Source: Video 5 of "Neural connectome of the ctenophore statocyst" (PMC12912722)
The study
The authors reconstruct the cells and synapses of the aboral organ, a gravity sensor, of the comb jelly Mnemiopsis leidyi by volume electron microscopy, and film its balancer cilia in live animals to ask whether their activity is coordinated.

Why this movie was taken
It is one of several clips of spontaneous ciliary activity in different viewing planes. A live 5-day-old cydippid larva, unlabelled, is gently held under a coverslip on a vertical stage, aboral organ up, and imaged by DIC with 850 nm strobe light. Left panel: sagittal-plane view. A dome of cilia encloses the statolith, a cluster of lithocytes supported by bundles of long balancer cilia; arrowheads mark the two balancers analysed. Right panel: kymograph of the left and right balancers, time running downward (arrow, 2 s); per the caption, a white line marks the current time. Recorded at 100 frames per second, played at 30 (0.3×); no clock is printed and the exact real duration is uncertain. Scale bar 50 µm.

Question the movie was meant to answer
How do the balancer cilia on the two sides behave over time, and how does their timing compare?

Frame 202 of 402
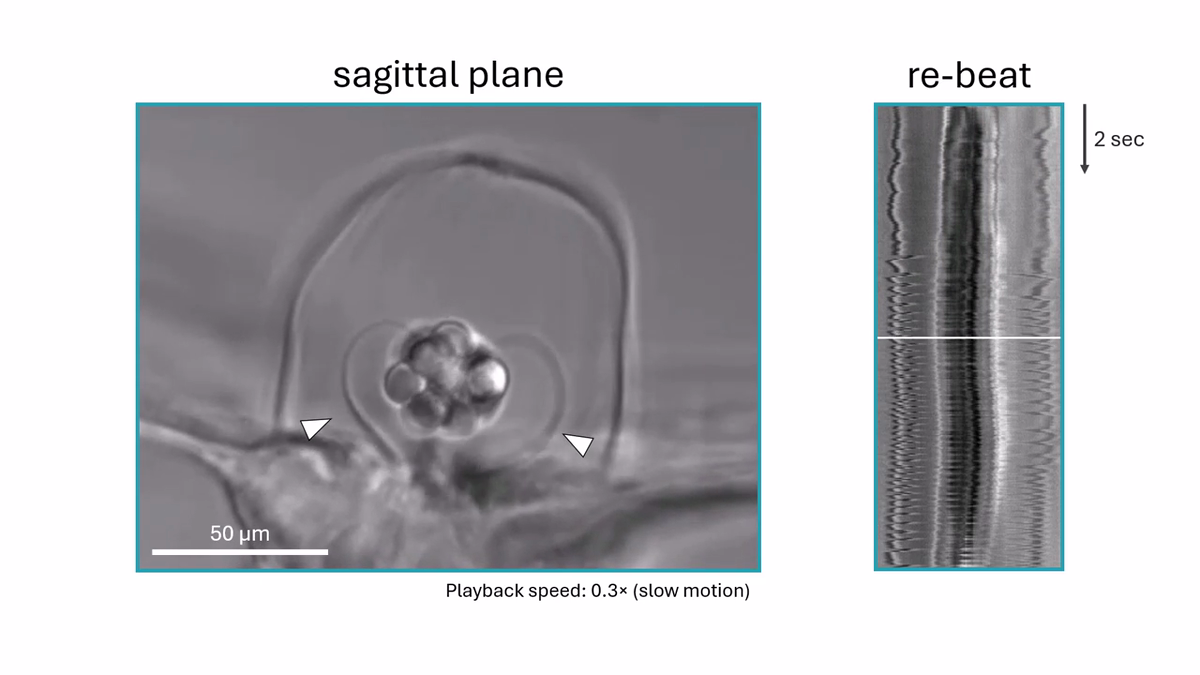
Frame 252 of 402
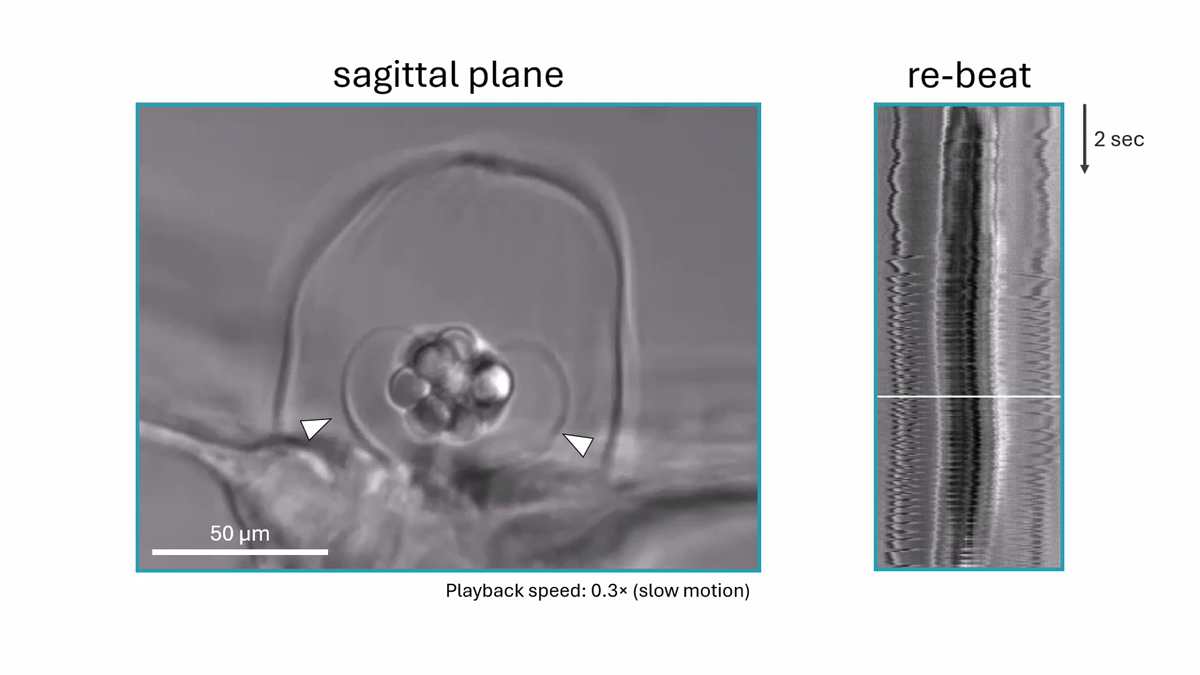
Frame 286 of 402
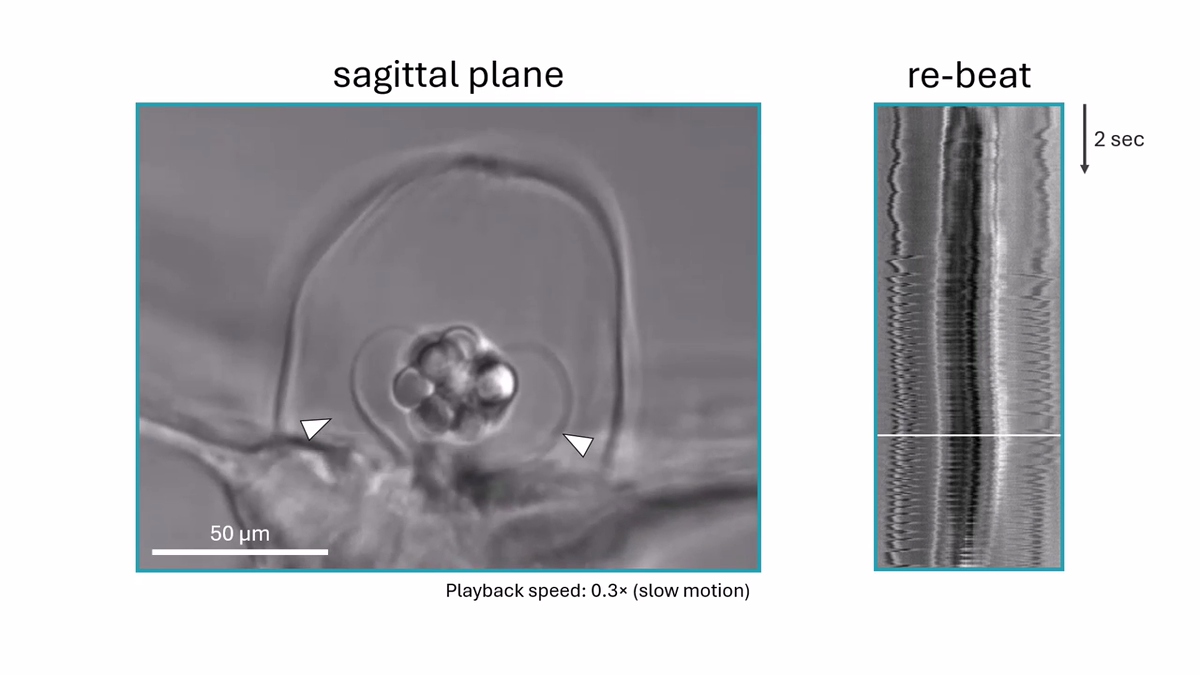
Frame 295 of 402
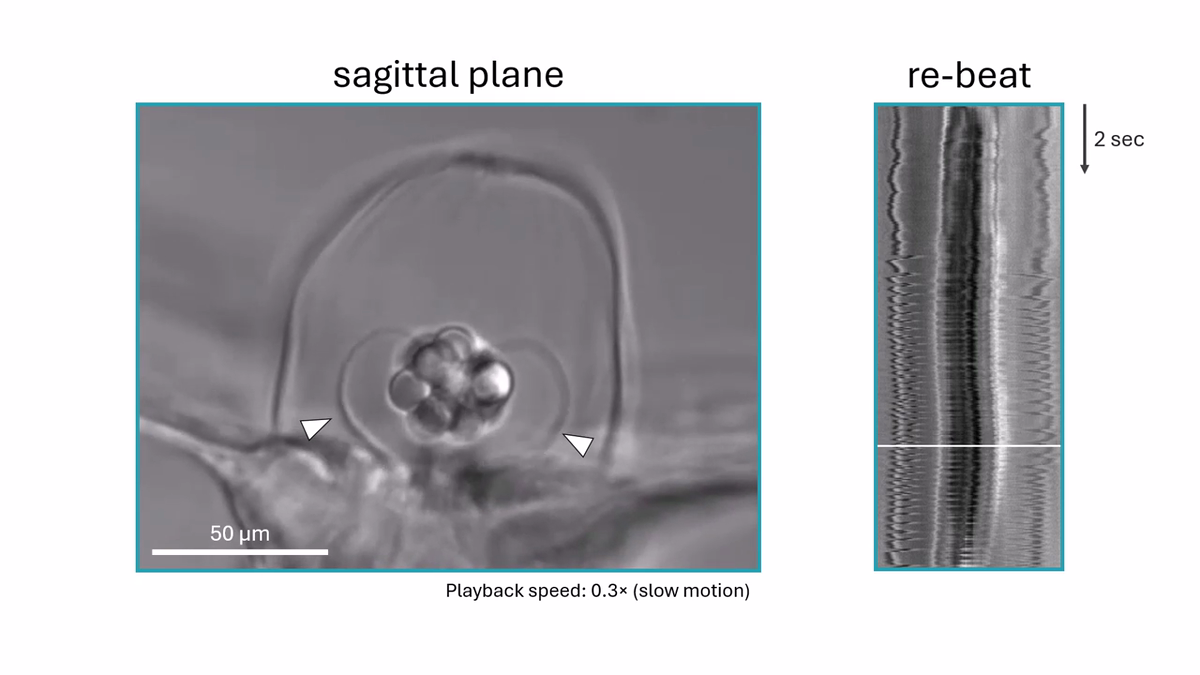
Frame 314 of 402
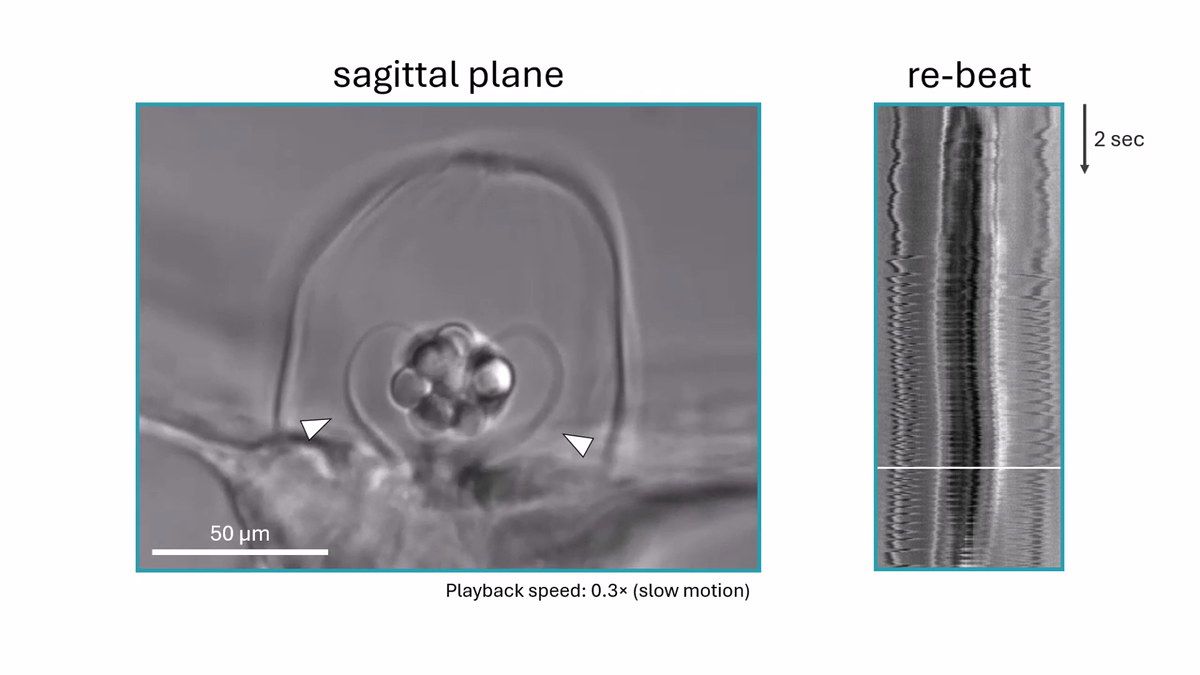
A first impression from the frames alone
Beat rate of each balancer varies inversely with statolith approach, with a full role reversal and no imposed tilt. Earlier notes, made from denser frames, record the cluster drifting about 2 µm toward the second balancer while that side slows to roughly half the leader's rate. The cluster then drifts about 5 µm back toward the leader, while the second side speeds up to a stroke every 4-6 frames and the leader slows to a gap of about 14 frames. The contact sheets agree with the late shift toward the leader. Statocyst balancers are known to change frequency with statolith load, but here the reciprocal change arises spontaneously and reverses. Inference: the organ may have a slow internal feedback loop in which load sets rate and unequal beating moves the mass, so the statolith wanders on its supports. The cluster moved about 1 µm back toward the leader at 286-295, before the second side sped up at about 313. That hints that position leads rate, but it rests on one small step.

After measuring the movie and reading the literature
Statolith sways as two balancers swap beat rates
In one film of one comb-jelly larva held upright, the balance stone drifted about 2.5 µm toward one supporting tuft of cilia and then 5-6 µm back, and both times the tuft it approached ended up beating more slowly than the other, but the film cannot show which change caused the other.

What cannot be settled comes first: whether the stone's movement changes the beat or the beat moves the stone. That needs the stone to be pushed, or many swings. I had one larva, one clip and two swings.

A comb jelly's balance organ is a stone of living cells held on four tufts of beating cilia. Tilting the animal shifts the weight, and the tufts change rhythm. The first reader saw this weight-rhythm link in an animal nobody tilted, with the two visible sides swapping roles.

The observation holds in 2 of 2 swings. The stone moved about 2.5 µm toward the right tuft, whose rate fell to 8-9 strokes per second while the left held near 20 (rates assume 100 frames per second). It then moved 5-6 µm the other way, and the right ended at 21 with the left at 8. Nine tissue landmarks agree on both drifts, and the tracker recovers known shifts. Subtracting organ tilt enlarges the drift. Position and rate difference correlate at 0.94, but slow random signals match such a swing about 7% of the time, so the statistics alone are not strong.

The causal hint is not supported. The small early step is stroke ripple. The stone turns at about frame 303, ten frames before the right tuft's first short interval, which favours position first. Cross-correlation instead puts rate ahead by up to ten frames, or near zero when only completed intervals are used. Strokes nudge the stone away from their own side by 0.1-0.2 µm, but the nudge reverses within two frames.

Other clips help little. None of 4 shows a clear spontaneous repeat or a reversal. Video 4, apparently the same larva, has a weak trend of the same sign. In the 60-degree panel of Video 8 the lower, loaded tuft is nearly silent, also the same sign. Video 6 goes against it: one tuft stops while the stone moves away from it. The 135-degree panel and Video 7 are not usable. Drift after both tufts stop in Video 4 depends on the landmark chosen, so I no longer lean on it.

The paper states that load changes beat rate and plots reciprocal rates in some sagittal larvae, but treats upright loads as equal and, in what I read, does not relate rate to stone position. Best reading, as inference: known load dependence during a spontaneous sway of unknown origin. A self-sustaining loop is possible but untested. What remains useful is a caution for this larva: track the stone before crediting left-right differences to nerves.

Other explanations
1. Rate moves mass (about 0.2). For: solo L strokes shift the cluster +0.22±0.04 µm away from L, solo R strokes -0.14±0.03 µm away from R; most lag estimates put rate ahead. Against: each push reverses within about 2 frames, too small for 5 µm without accumulation; the turn at 303 comes before R's first short interval. Video 4 drift during arrest is weak evidence only: 2.3-2.5 µm against left landmarks but 0.3 µm against the right one.
2. Slow closed loop, load to rate to position (about 0.1). Needs both arrows; neither is shown, and only one reversal exists.
3. Common neural or postural drive changing bundle set-point and rate together (about 0.2). For: the paper shows ANN synapses on balancers; both bundles change posture with the cluster; the Video 6 arrest does not follow load. Against: nothing neural is recorded.
4. Artefact, organ tilt or tissue contraction, as full explanation (about 0.05). A 0.3-degree fitted tilt at 280-304 precedes swing 2 and could trigger it, but it returns toward zero while the statolith continues, and all 9 landmarks agree on the drift.
The two out-of-plane balancers are unseen and could also push.

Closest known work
Nearest paper opened: PMC12912722 (the source). Same: animal, left/right CBF, reciprocal sagittal rates in some larvae, tilt-dependent asymmetry (Video 8), loop hypothesis. Left as new: in one upright larva, statolith displacement of microns within seconds co-varying with the left-right rate difference. Tamm 1980, 1982, 2014, 2015, Horridge 1965, Lowe 1997: not opened, known only through the source's citations; they hold the load-frequency principle and may describe this. PMC10272528: keyword search only, no match for balancer, statolith or statocyst. PMC5531833: title/abstract only, neural ciliary arrests in Platynereis. Six searches found no paper on spontaneous statolith sway coupled to balancer rate; the older literature is outside this index.

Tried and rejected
The 1 µm lead step at 286-295: within beat ripple. Organ tilt as full cause: subtraction enlarges the drift. Lag as proof of direction: estimate moves from +5-10 frames to about 0 depending on how rate is defined. L alone gives no usable lag (optimum at the edge of the window, -45). Velocity regression (R2 0.87): both signals share one slow swing. Video 4 drift during arrest as evidence that beating is not needed: downgraded, landmark-dependent. Main frames 1-60: poor template match (0.66-0.85) while focus changes. Video 6 automated L peaks after about 397 and Video 4 L trace at 135-158 failed; the last Video 4 L beats were placed by eye from the raw kymograph. The printed '2 s' arrow spans about 60 frames, so it appears to be playback time if recording was at 100 fps.

